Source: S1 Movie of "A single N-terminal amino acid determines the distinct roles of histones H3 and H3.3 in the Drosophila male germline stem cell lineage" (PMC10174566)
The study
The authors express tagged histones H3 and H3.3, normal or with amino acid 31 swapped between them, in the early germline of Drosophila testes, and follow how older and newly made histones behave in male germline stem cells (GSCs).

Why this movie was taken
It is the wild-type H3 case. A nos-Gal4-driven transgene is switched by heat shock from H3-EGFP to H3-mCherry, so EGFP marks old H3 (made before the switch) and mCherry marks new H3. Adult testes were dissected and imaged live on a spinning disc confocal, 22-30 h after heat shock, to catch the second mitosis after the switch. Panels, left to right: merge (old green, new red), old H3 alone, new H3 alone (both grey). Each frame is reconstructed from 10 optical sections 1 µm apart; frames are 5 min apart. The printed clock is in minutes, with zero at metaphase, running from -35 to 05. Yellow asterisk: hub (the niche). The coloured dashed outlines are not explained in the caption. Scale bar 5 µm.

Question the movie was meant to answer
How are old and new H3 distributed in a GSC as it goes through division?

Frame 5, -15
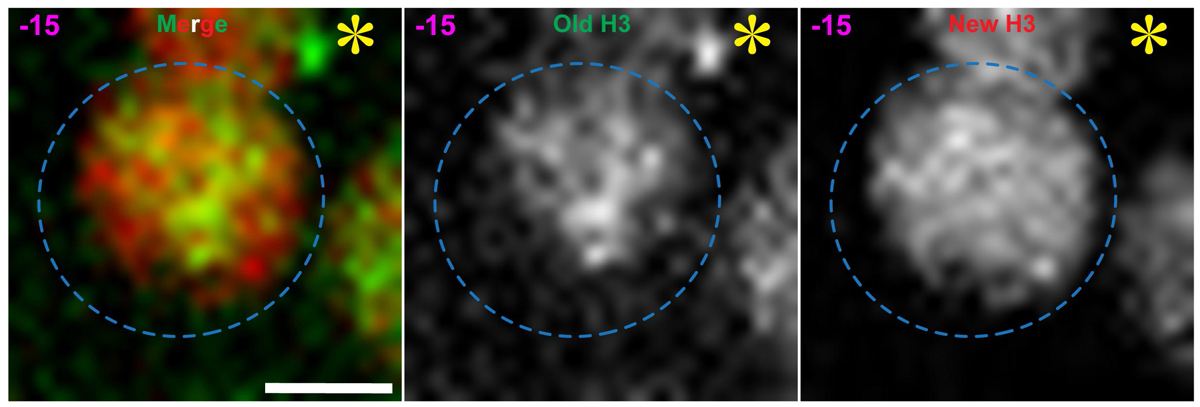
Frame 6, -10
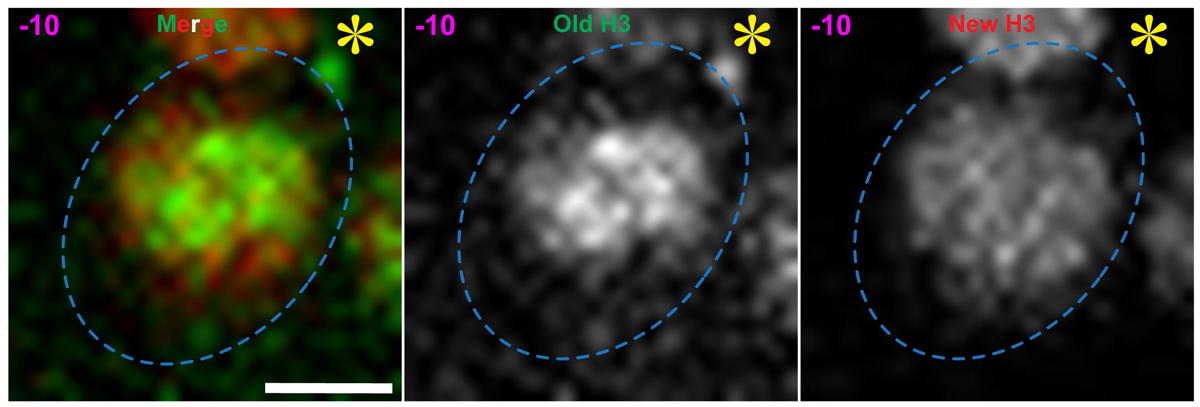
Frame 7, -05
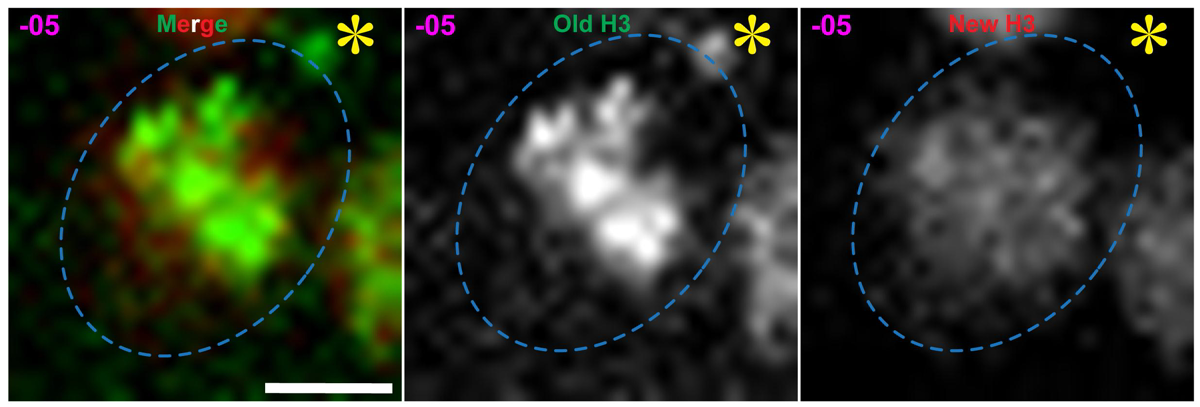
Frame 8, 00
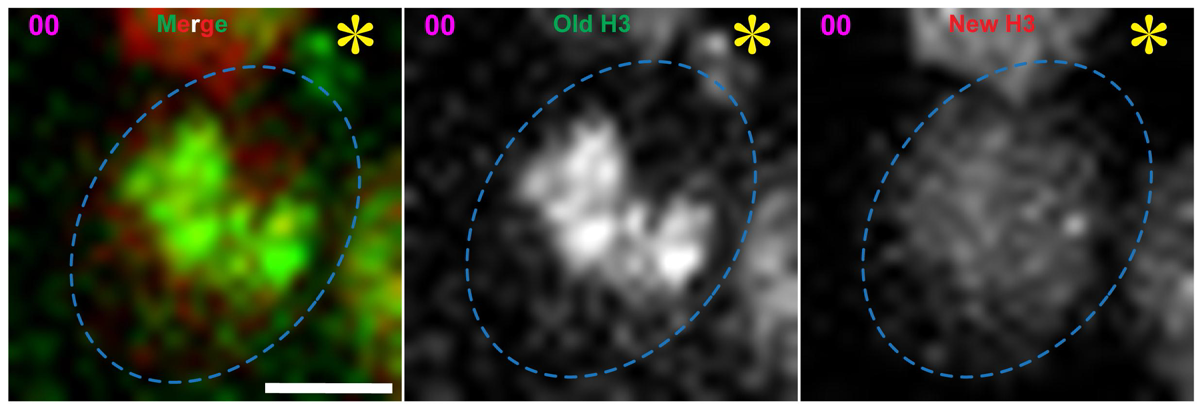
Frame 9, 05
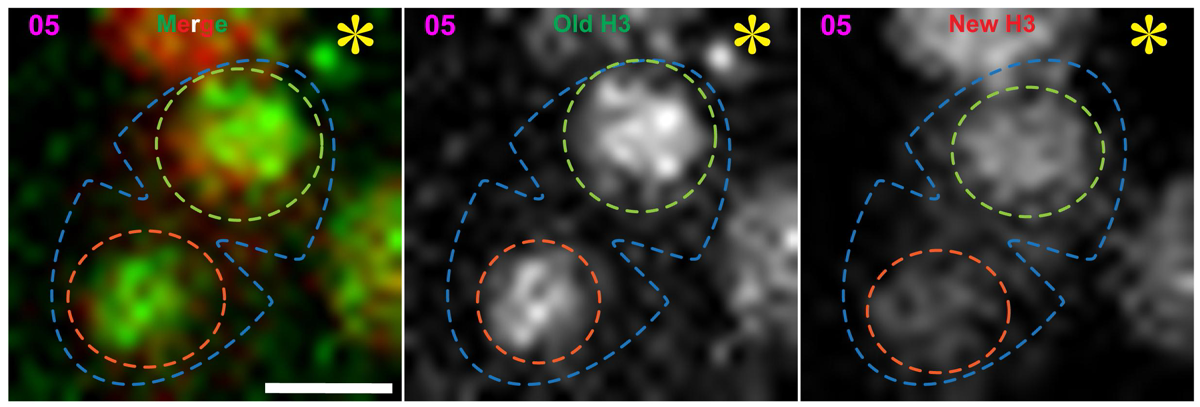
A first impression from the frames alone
New H3 is more unequal than old H3, and on the same side: the hub-distal daughter is almost empty of new H3. Seen: at 05 the hub-side set has more old H3 and clearly more new H3, while the distal set has obvious old H3 but barely visible new H3. This is not the reciprocal pattern expected if new histone went to the differentiating daughter. Inference: because most new H3 was diffuse at 00, the inequality may come from how the cloud was recaptured (unequal nuclear import, timing or cytoplasmic volume) rather than from sister-chromatid composition. It rests on one cell and one frame, without a DNA reference.

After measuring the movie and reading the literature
New histone also favours the stem-cell daughter
In the one dividing fly stem cell shown, the daughter next to the niche has about twice as much newly made histone as its sister; the paper reports the same-side bias (25 of 29 cells), but in none of its 29 cells is new histone more uneven than old, as it appears here.

Three tests this claim needs could not be run: raw z-stacks, a DNA reference, and frames after telophase do not exist here. The evidence is one cell in one frame.

When a male germline stem cell divides, old H3 is expected to stay with the stem cell. The reader noticed that in the last frame new H3 also sits mostly on the hub side, more unevenly than old H3.

The direction is real in this cell. At clock 05, equal discs give hub/distal ratios of 1.39 for old and 2.03 for new; the drawn outlines give 1.78 and 2.20; half-maximum masks give 1.72 and 2.21. Display scaling is not the cause, and the half facing away from a bright neighbour gives the same answer. 'Almost empty' is wrong: the distal set has about half the hub-side mean.

The ranking, new more unequal than old, is less secure. Subtracting one pair of local cytoplasm spots gives new 1.36 and old 1.52; annulus values from a check give about 1.66 and 1.35, keeping it. The hub-side new H3 is centred about 1.3 um from the old H3, so part of it is not on that chromatin. In other movies the spermatogonial pair is even, but single stem cells of types the authors call symmetric range from 0.55 to 1.65, and the H3.3 cell also has new above old.

The source paper reports the shared direction: old 1.91, new 1.27, n=29, with new hub-biased in 25 of 29 by sign. It ties this to higher nucleosome density on the stem-cell side, as in its earlier report of about 1.5-fold more total H3 there. Yet new is less unequal than old in 29 of 29 cells, at most 1.69-fold. This movie's ending is therefore atypical, or was measured differently.

Unequal recapture of a diffuse cloud remains untested. At metaphase about half of new H3 overlies the old-H3 chromosomes and it splits about evenly at the plate (1.01; 0.85-1.30); at 05 the halves differ 2.0-2.3-fold. Against this, the split depends on the line (0.56-1.16 in frames 5-7), neighbour light enters it, and dispersed new H3 has been seen after free histones were cleared, so it may be chromatin.

Verdict: the same-side bias is seen and already published. Its excess over old H3 is seen in one cell, against 0 of 29 tabulated, and is most likely measurement. Nothing new is established.

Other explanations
Unequal recapture of a diffuse new-H3 pool (first reader), about 20% as main cause of the excess. For: at clock 00 about 48% of new H3 in the cell lies over the old-H3 footprint, 83 on it against 56 just off it; new H3 split at the plate is 1.01 (0.85-1.30 when the line moves 15 px), then 2.0-2.3 at 05, with box totals 2631 and 2774; new-H3 centroid off old-H3 chromatin. Against: at -15 to -05 the same split ranges 0.56-1.16, so it depends on the line; box totals include neighbour light; import was not observed; dispersed new H3 may be loosely condensed chromatin, since PMC9134767 still sees it after a histone-clearance buffer. At metaphase new H3 is still higher on chromatin than off it.
Sister chromatids truly more unequal in new than old H3: about 10%. Against: 0 of 29 cells. No DNA or clearance test here.
Distal set partly out of imaged depth: about 10%. It would dim both channels, so it explains the shared part better than the excess; box totals do not fall much (old 2886 to 2781), but no stack to exclude it.
Bleaching or display scaling: under 5%; both daughters share one frame and panels match the merge.

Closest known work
Nearest: PMC10174566 (source, opened): same-side new-H3 bias at telophase, 3D sums, n=29; differs only in that new is less unequal than old in all 29. What is left as new: one cell with the reverse ranking in a 2D rendering, not an established finding.
PMC9134767 (opened by passages): about 1.5-fold more H3, 1.4-fold H4, 1.3-fold H2A on the GSC side at telophase, not in SGs; accounts for new sharing the old side; no such ranking in passages read.
PMC9640340 (opened by passages): 3D voxel protocol with background from hub or negative tissue, not local cytoplasm, so cytoplasmic new H3 could enter ratios (my inference).
PMC12993947 (opened): old and new may share directionality. PMC12993950 (opened): argues endogenously regulated H3.1 segregates symmetrically. PMC12595462: could not be opened.
PMC11092439 (opened by passages): polymerase levels and old/new separation; different result.
PMC8491657 (abstract only): unequal sibling nuclei in fly neural stem cells; precedent only.

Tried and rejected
Display scaling: rejected. Neighbour blur as sole cause: unlikely, far half 2.24. 'Almost empty' distal set: rejected. My first claim that local subtraction reverses the ranking: narrowed, since only one of two local choices does. Gross depth loss: not seen in box totals, not excluded. Searches for asymmetric nuclear import in this stem cell returned nothing direct.

